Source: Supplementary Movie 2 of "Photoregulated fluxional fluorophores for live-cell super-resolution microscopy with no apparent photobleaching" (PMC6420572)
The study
The authors made a small-molecule dye, PFF-1, that is dark until a violet light pulse converts some molecules to a form that switches spontaneously between dark and fluorescent. They use it for single-molecule localization microscopy (SMLM) of acidic vesicles in living cells.

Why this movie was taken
It is part of the vesicle tracking in live human neurons differentiated from SH-SY5Y neuroblastoma cells. Cells were incubated with 500 nM PFF-1 for 10 min, without washing; the authors take the labelled spots to be synaptic vesicles. One 405 nm pulse (20 ms) was given, then imaging was at 561 nm. It is a single 2D panel of reconstructed localizations on black, not a raw camera image; cell outlines are not shown. The colours run from dark red to yellow-white; the scale is not explained, but probably brighter means more localizations. The printed clock runs from 0.00 to 12.96 s over 82 frames, about 0.16 s apart. Scale bar 2 µm.

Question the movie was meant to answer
How, if at all, do individual labelled vesicles change position over about 13 s, and do they differ from one another?

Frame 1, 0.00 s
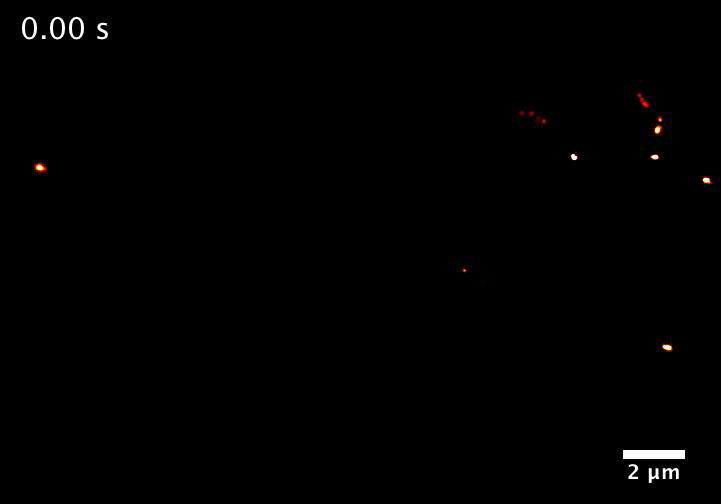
These neurons carry acidic vesicles, whose V-ATPase pumps protons into the lumen; in synaptic vesicles that gradient powers neurotransmitter loading. PFF-1 marks acidic compartments, which the authors take to be synaptic vesicles, though endosomes and lysosomes are also acidic and this frame cannot separate them. From other work, neuronal vesicles can be carried along microtubules by kinesins and dynein, typically at around a micrometre per second, jiggle within crowded cytoplasm, or be held by tethers to actin, membrane or neighbouring vesicles. The experiment asks which of these behaviours individual vesicles show over 13 s.

At the start, the vesicle population already looks mixed. Several vesicles give compact, dense clusters of localizations roughly 0.2–0.3 µm across, as expected if each stayed nearly in place while its dye molecules blinked. Elsewhere, sparser localizations form a row of faint spots nearly 1 µm long and a short streak of about 0.5 µm. These are probably vesicles that moved while localizations accumulated, spreading them along a path, but aligned neighbouring vesicles or a tubular endosome would look similar. Brightness also depends on how many dye molecules were switched on, so faint need not mean small. One frame cannot establish motion, and without cell outlines, axon, bouton and soma cannot be assigned.

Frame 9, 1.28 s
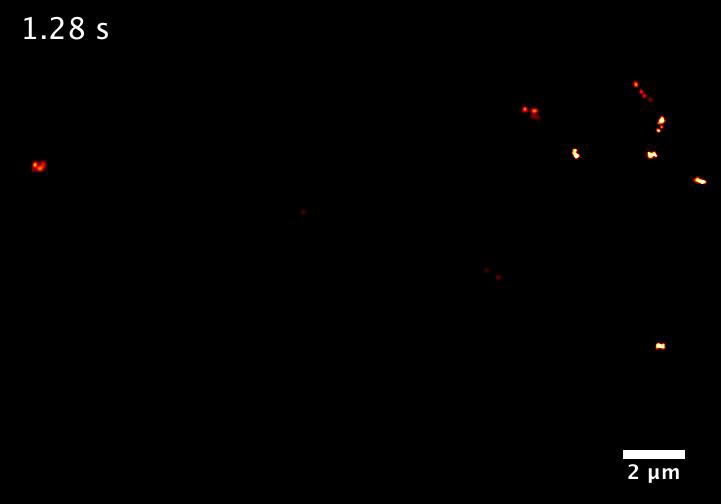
Most of these vesicles are held in place or creep slowly; none shows sustained transport near 1 µm/s. Three dense clusters stay within about 0.15 µm of their starting points, as expected of tethered or caged vesicles. The lowest one advances about 0.2 µm in small same-direction increments, while the one at the far edge stays nearly put, then shifts about 0.15–0.2 µm late. Because their neighbours do not share these displacements, stage drift is an unlikely cause; slow motor pulling or biased jiggling could explain them.

The faint row keeps rearranging along the same stretch, while the streak lengthens to about 0.7 µm and extends away from the close pair. My reading of these as travelling vesicles now looks weaker: if each snapshot spans only 0.16 s, such spreads would need speeds above typical motors. Several neighbours, a tubular endosome or rapid back-and-forth motion fit better. The close pair keeps its spacing of roughly 1 µm, while the signal of the member nearer the streak swaps between two spots about 0.3 µm apart, probably through blinking. Sparse spots elsewhere cannot be linked into tracks, but nearly all fall within about 1 µm of the line from the isolated vesicle to the lowest one, so they may be dim vesicles in one unseen neurite.

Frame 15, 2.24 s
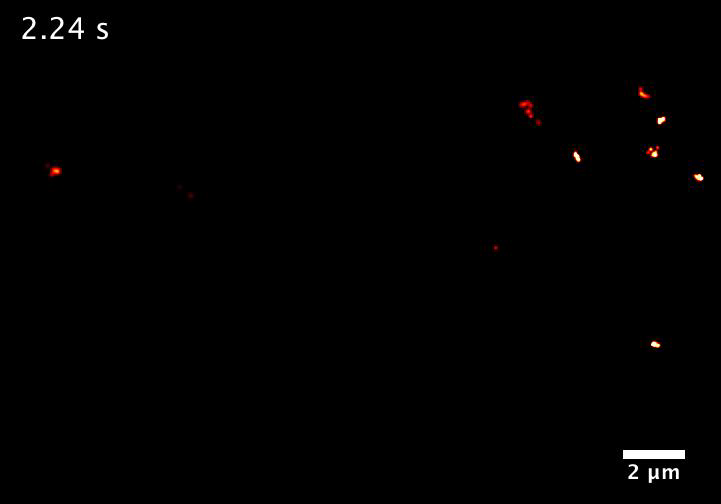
One acidic vesicle, lying well away from the others, now makes the largest net move: about 0.55 µm toward the main group in 0.96 s. It barely moves at first, creeps and spreads slightly, then covers most of the distance in the last 0.16 s. This uneven advance could be a short motor-driven run after a pause, but with so few localizations and a single large step, loose diffusion fits too.

The lowest vesicle wavers by about 0.1 µm, then moves about 0.2 µm further in the direction it had already crept, roughly 0.4 µm in all since the start. Such slow, nearly one-way creep could be weak motor pulling or biased jiggling on a slack tether. The close pair and the other dense clusters stay within about 0.1 µm, arguing against stage drift and supporting tethering or caging.

The streak shortens to about 0.35 µm around nearly the same centre, so its earlier lengthening was probably not outward travel. The faint row changes from roughly straight to bent without net displacement, consistent with blinking among several neighbours or a flexible tubular endosome.

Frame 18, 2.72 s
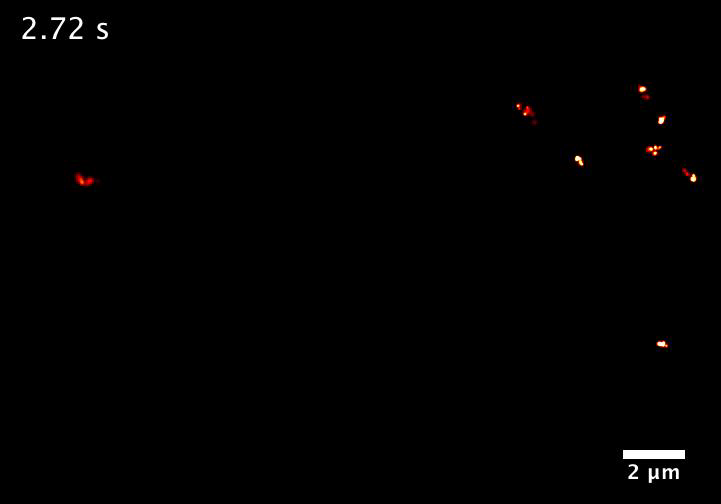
The isolated vesicle is now in directed transport. It covers about 1 µm toward the main group in 0.48 s, in successive steps of roughly 0.25, 0.4 and 0.35 µm along nearly one line. That continues the heading of its last jump and averages about 2 µm/s, fast but within reported ranges for axonal vesicle motors. Diffusion would seldom align so many steps, so loose diffusion, which I left open earlier, now looks unlikely. A kinesin or dynein run along a microtubule is the probable cause, though unmarked polarity hides which. Its localizations spread over about 0.6–0.8 µm, partly because it moves while they accumulate.

The rest behave differently. The lowest vesicle turns back by about 0.2 µm, undoing its latest creep, which favours a slack tether or opposing motors over steady transport. The far-edge vesicle creeps about 0.2 µm; the sparse tail beside it could be a brief excursion or a neighbour. The dense clusters between them barely move, and the faint row keeps rearranging in place.

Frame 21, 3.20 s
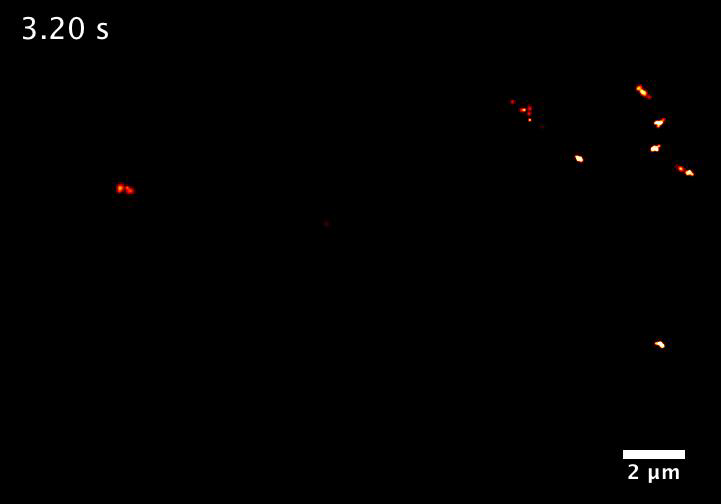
The isolated vesicle's motor run continues and speeds up: it covers about 1.3 µm in 0.48 s, roughly 2.8 µm/s, in steps of about 0.55, 0.4 and 0.35 µm. Its heading hardly changes, so since 2.24 s it has travelled about 2.3 µm without a pause or reversal, as expected for cargo on a fairly straight microtubule track. Speed does not name the motor. From other work, the kinesin-3 KIF1A walks about 2.5 times faster than kinesin-1, yet averages only about 1.8 µm/s in vitro (PMC7939386), while endosomes driven by dynein in axons range up to 5 µm/s (PMC4674899). Kinesin-3 in a warm cell or dynein is plausible. Its localizations end as two lobes about 0.3 µm apart, probably bursts of blinking at two points along its path, though two vesicles moving together would look similar.

The lowest vesicle and the dense clusters mostly hold within about 0.1 µm, consistent with tethering. The far-edge vesicle creeps another 0.2 µm; its neighbouring signal disappears, then returns, so blinking could explain that. The faint row rearranges without net travel.

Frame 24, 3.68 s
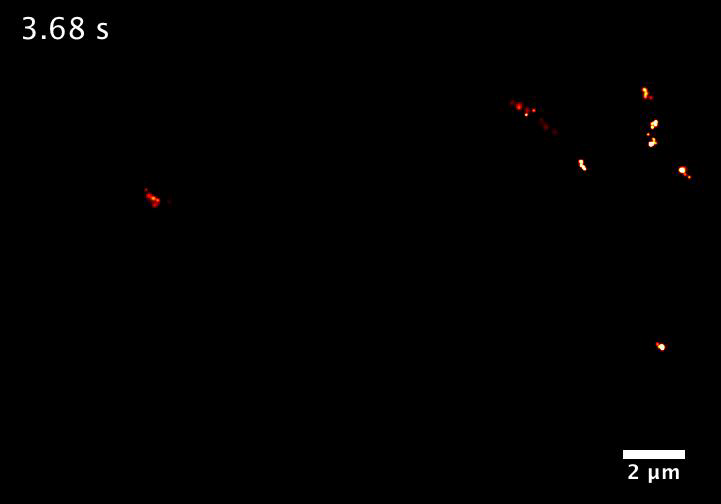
The isolated vesicle's motor run falters, then recovers. It covers about 1 µm toward the main group (average 2 µm/s), but its steps are roughly 0.2, 0.25 and 0.55 µm, so it slows well below its previous pace before returning to about 3 µm/s. Its last step tilts slightly from the earlier heading. A brief obstacle, motor detachment and rebinding, or a curve or switch in the microtubule track could explain this. Its two lobes merge into one cluster while it is slowest and spread again as it speeds up, favouring one vesicle smeared along its path over two travelling together.

Smaller motions continue among the others. The close pair narrows from about 0.85 to 0.6 µm, mostly in the last 0.16 s, while the dense vesicle nearest the faint row creeps about 0.2 µm in small, same-direction steps, so its confinement is loose. The far-edge vesicle keeps creeping the way it has gone throughout, about 0.2 µm more and roughly 0.8 µm since the start; such persistence fits slow pulling or a drifting cage better than a short fixed tether. The faint row ends about 1.7 µm long, but sparse localizations cannot show whether vesicles left it. The lowest vesicle stays nearly in place.

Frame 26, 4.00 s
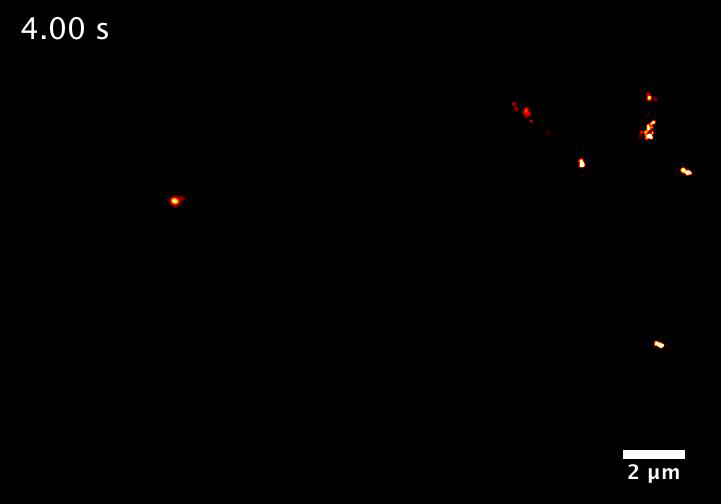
The isolated vesicle's run comes to a stall or near-stall. It first continues toward the main group by about 0.5 µm in 0.16 s (about 3 µm/s), its localizations smeared over about 0.8 µm along the path. Then its centre moves only about 0.2 µm, its leading edge stops advancing, and the localizations gather into one brighter, compact cluster. That is expected when a vesicle lingers and its blinking molecules pile up in one place, though more emitting molecules may add to the brightness. The smear lies at an angle to the earlier path, so the vesicle may have met a bend, crossing or end in its microtubule track. An obstacle, opposing motors or detachment could also halt it, and 0.16 s is too short to call a lasting stop.

The close pair keeps converging: its two clusters become one irregular patch about 0.5 µm long. The vesicles may now touch, but overlapping localizations in 2D cannot show fusion. The other dense vesicles shift by 0.15 µm or less, still confined, and the faint row flickers in place.

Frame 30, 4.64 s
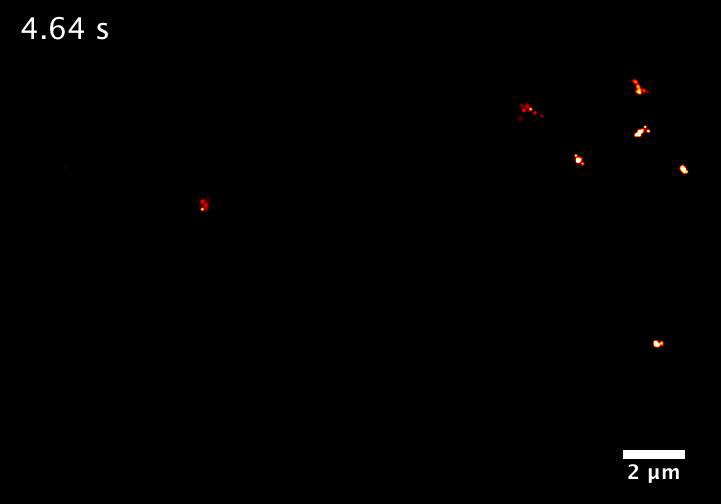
The isolated vesicle's stop was a pause: its motor run resumes on nearly the same heading. It stays put for about another 0.16 s, then advances in steps of roughly 0.25, 0.25 and 0.4 µm. That is about 0.9 µm in all, with speed recovering from about 1.5 to 2.5 µm/s. This argues against a track end or permanent capture and favours a brief obstacle, opposing motors or detachment and rebinding. Its signal weakens as it departs, as expected if fewer localizations pile up in one place, though fewer emitting molecules could contribute.

The streak beyond the close pair stays compact for most of the interval, then shifts about 0.3 µm and spreads to about 0.5 µm. A short excursion or blinking of another neighbour could explain this. The close pair splits into several spots before becoming an elongated patch, so its earlier merged look gives no support for fusion. The other dense vesicles remain confined, and the faint row rearranges in place. A faint spot in the empty middle appears briefly, then vanishes, too short-lived to track.

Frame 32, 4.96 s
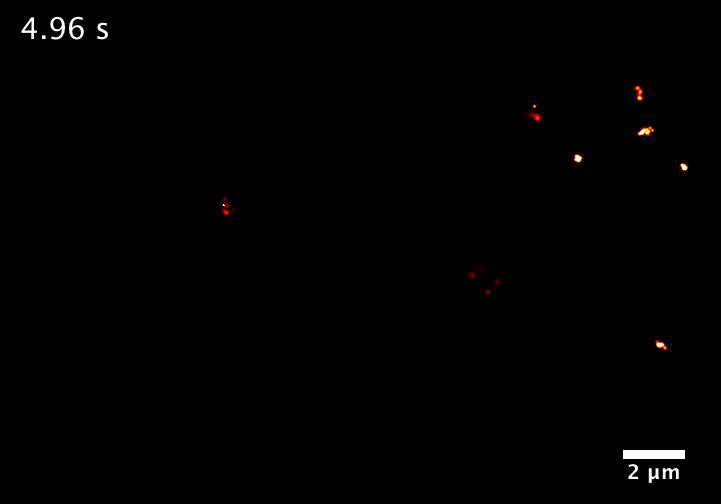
The isolated vesicle's motor run carries on after its pause, taking it about 0.7 µm further toward the main group in steps of roughly 0.3 and 0.4 µm (about 2.2 µm/s on average). Resuming on broadly the same heading supports the earlier reading of a temporary halt. Its localizations now spread up to about 0.5 µm across the path, which forward motion alone cannot explain; sideways wobble, poor localization of few molecules or an extended cargo could.

In the empty middle, a few faint localizations give way to a loose group nearly 1 µm across. Linking them as one vesicle would require about 10 µm/s, too fast for typical motors. One member lies within 0.2 µm of the faint spot seen before 4.64 s, and most faint spots so far fall within about 1 µm of the line from the traveller's starting point to the lowest vesicle, a small part of the field. Stray dye should scatter more widely, so several dim vesicles, or dye held within one unseen neurite, are likelier.

The faint row condenses toward its end nearest the dense vesicles, and the streak contracts, then re-extends around nearly the same centre; blinking can explain both. The dense clusters and close pair stay within about 0.15 µm, still confined.

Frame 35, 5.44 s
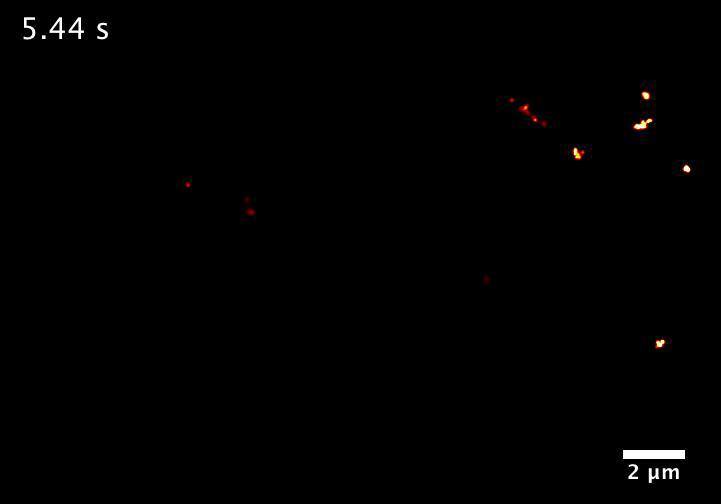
The isolated vesicle is probably still on its motor run, though the evidence is thinner. It first slows, creeping about 0.15 µm, then almost vanishes for one time point. A faint spot then appears about 0.65 µm further on. If this is the same vesicle, it averages about 1.7 µm/s over the interval, on nearly its old heading. Dimming fits blinking, loss of active dye or drifting out of focus. A new faint spot about 2 µm behind it, beside the earlier path, could be a second vesicle or stray dye; one appearance shows no direction.

Faint signal returns to the same part of the empty middle after a gap, favouring a dim or out-of-focus vesicle there over purely stray dye.

The faint row spreads back to about 1.3 µm, so its earlier condensation was not lasting movement toward the dense vesicles. The streak gathers into one bright cluster, shifting about 0.2 µm, as expected if its vesicle lingers or one neighbour dominates. The dense vesicles and close pair move 0.2 µm or less, still loosely confined.

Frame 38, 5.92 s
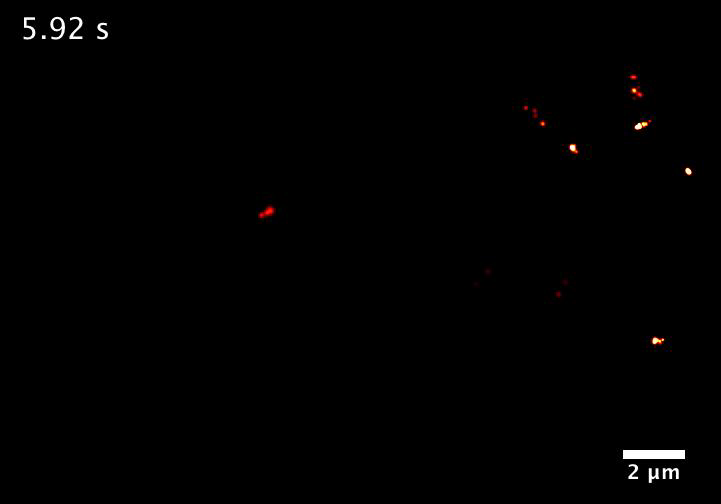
The isolated vesicle is still moving toward the main group, but its run has slowed to about half its usual pace. It covers about 0.5 µm in 0.48 s (roughly 1.1 µm/s) in even steps of about 0.15–0.2 µm, without a clear pause. Fewer engaged motors, more drag or opposing motors could explain this. Its localizations recover, so the earlier dimming was probably blinking or a brief focus change, not lasting dye loss. The faint spot behind it does not return there, and another appears once much further back, too far to be the same vesicle at motor speeds.

The streak fades, brightens near its old position, then breaks into dimmer spots spanning about 0.6 µm. This favours several blinking neighbours or a flexible tubule, though a short excursion remains possible. The faint row almost disappears, then returns along the same line, as blinking predicts for structures held in place. The dense vesicle nearest it shifts about 0.2 µm; the other dense vesicles and close pair remain confined.

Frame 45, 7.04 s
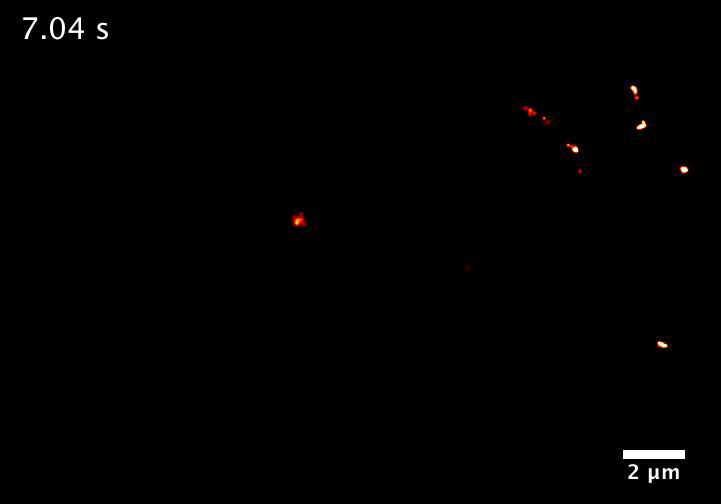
The isolated vesicle continues at the slower pace, then stalls. It travels about 1.1 µm toward the main group in 1.12 s, mostly at 1–1.2 µm/s on roughly the same heading, but its centre barely moves in the last 0.16 s. As the reduced speed lasts over a second, more drag, opposing motors or a change in the engaged motors seems likelier than a momentary obstacle. Its signal brightens as it halts, consistent with localizations piling up, though blinking contributes: it also brightened once while moving. The stall could be another pause, like that near 4.00 s.

Two faint spots appear once, about 2 µm ahead of it, too far for one step by this vesicle. A dim spot about 0.75 µm from the dense vesicle nearest the faint row appears twice in the same place, probably a stationary neighbour blinking.

The close pair, which was still one elongated patch, tightens to about 0.4 µm, close to the size of a single dense vesicle. Its members may be docked side by side, or one may have gone dark or out of focus; overlap in 2D cannot show fusion. The streak draws back into a compact cluster and the faint row nearly vanishes, then returns. The lowest, far-edge and other dense vesicles shift 0.2 µm or less.

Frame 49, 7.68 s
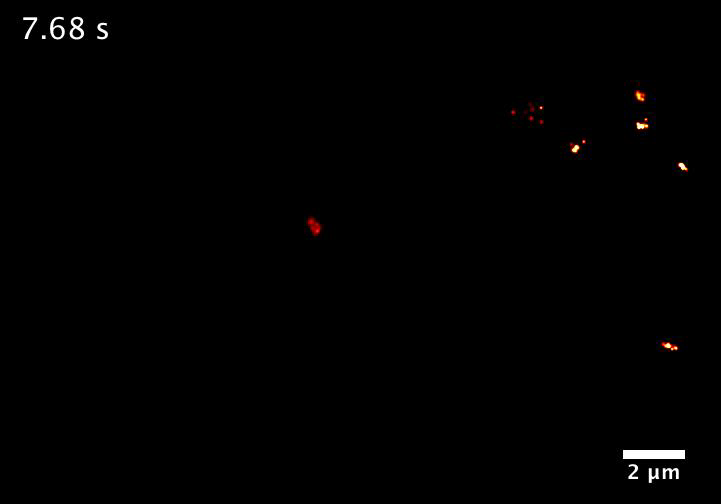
The isolated vesicle's stall was brief. It resumes slow, uneven travel toward the main group, gaining about 0.5 µm in 0.64 s (about 0.8 µm/s) on nearly its old heading. Two forward moves of about 0.2 µm are followed by an apparent setback of about 0.15 µm, then another advance. Its localizations spread over about 0.5 µm just before the setback, so this could be scatter in a sparse signal rather than a true reversal. If real, it would suit opposing motors; higher drag or fewer engaged motors could still explain the slow pace. Its dimming mid-interval fits localizations spreading along the path, or fewer emitting molecules.

The lowest vesicle creeps about 0.25 µm in small, mostly same-direction shifts, still consistent with a loose tether. The far-edge and other dense vesicles move 0.15 µm or less. The faint row becomes a scatter about 1 µm by 0.5 µm, which favours several neighbouring vesicles over a single thin tubule, though poor localization could broaden it.

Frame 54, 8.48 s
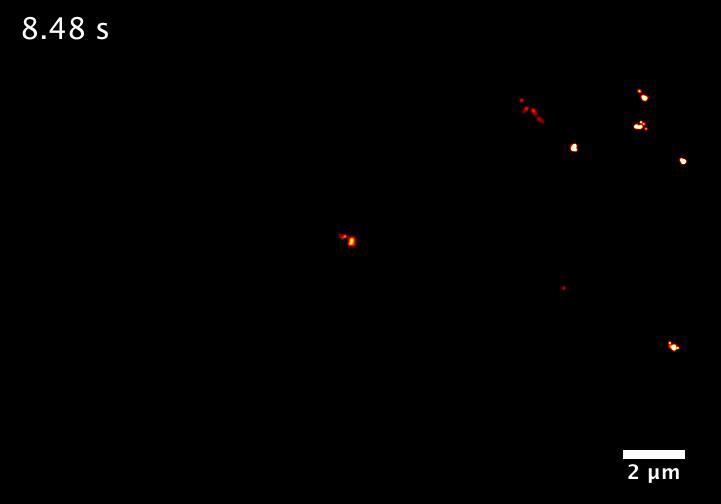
The isolated vesicle regains fast, probably motor-driven transport, covering about 1.2 µm in 0.80 s. It starts slowly, at about 0.75 µm/s for 0.32 s, then takes steps of roughly 0.35, 0.3 and 0.4 µm (about 2 µm/s). The long slow phase was therefore reversible, as expected if opposing motors disengage, more motors engage or local drag falls. Its path now points closer to the lowest vesicle than to the upper clusters. Its signal becomes brighter and more compact even as it accelerates, so brightness is a poor guide to stalling here; better focus or more emitting molecules probably explains this, and the setback near 7.68 s was probably scatter.

The faint row thins, then returns as a narrow line about 1 µm long, so its broad scatter no longer favours separate vesicles over a tubule. A faint spot ahead recurs in one place, probably a held vesicle blinking; one 2 µm away is too distant to link. The dense vesicles move 0.2 µm or less, still confined.

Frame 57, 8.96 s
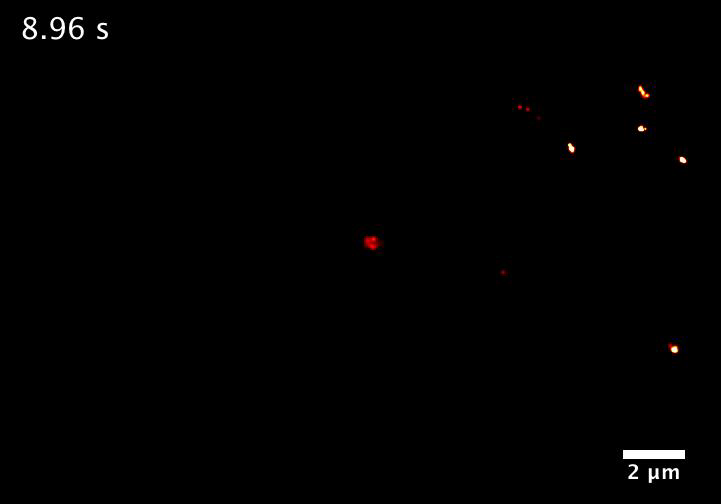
The isolated vesicle is still being carried, probably by motors, but the fast burst has eased. It gains about 0.7 µm toward the main group in 0.48 s (roughly 1.5 µm/s), in uneven steps of about 0.3, 0.15 and 0.35 µm. The last swings sideways by about 45°, which may be only scatter in its now diffuse signal. It is compact and bright when first seen moving on, then dims and spreads to over 0.6 µm, and ends as a round, diffuse patch about 0.5 µm wide. Spread this even in all directions is not a smear along the path; drifting out of focus or poor localization of fewer emitting molecules is likelier.

The faint spot I took for a held vesicle does not reappear in place. The other, about 2 µm beyond it, shifts about 0.4 and 0.9 µm between frames; the next spot lies 2 µm back, about 0.85 µm from the held one. These fit several dim vesicles better than one moving vesicle, and since all lie along the traveller's heading, they may share its neurite.

The streak re-extends to about 0.45 µm around nearly the same centre, while the faint row falls to a few flickering spots. The dense vesicles stay within about 0.1 µm, still confined.

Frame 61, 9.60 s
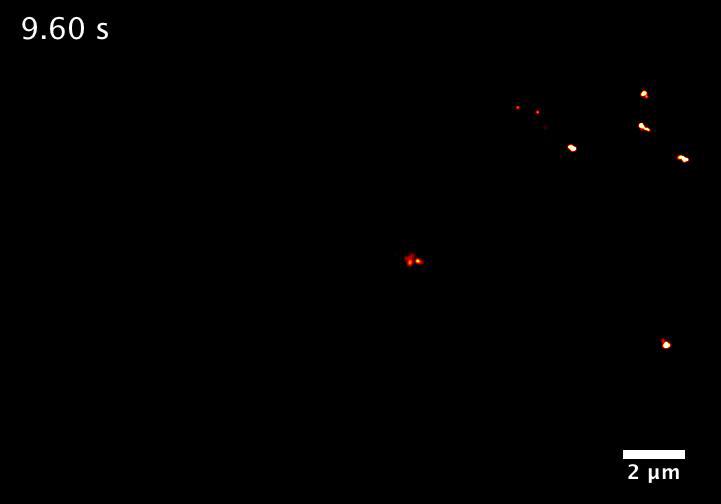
The isolated vesicle changes gear again, from slow creep to a fast run, and motors remain the probable cause. For 0.32 s it makes two steps of about 0.2 µm, veering sideways. It then advances roughly 0.5 and 0.65 µm toward the main group, close to its long-term heading. The last step implies about 4 µm/s, but its uneven signal makes single-step speeds rough; the average is about 2.3 µm/s.

Its signal, diffuse before, sharpens into several brighter spots that stay about 0.4–0.5 µm across even during the slow steps, so motion alone cannot explain the spread. A larger endosome or lysosome, or several vesicles carried together, now deserves more weight than one synaptic vesicle (about 40–50 nm from other work), though localization error contributes.

The lowest vesicle shifts about 0.3 µm toward the empty middle, appearing two-lobed partway, still consistent with a loose tether. The streak contracts in place, the faint row flickers, and the other dense vesicles stay confined.

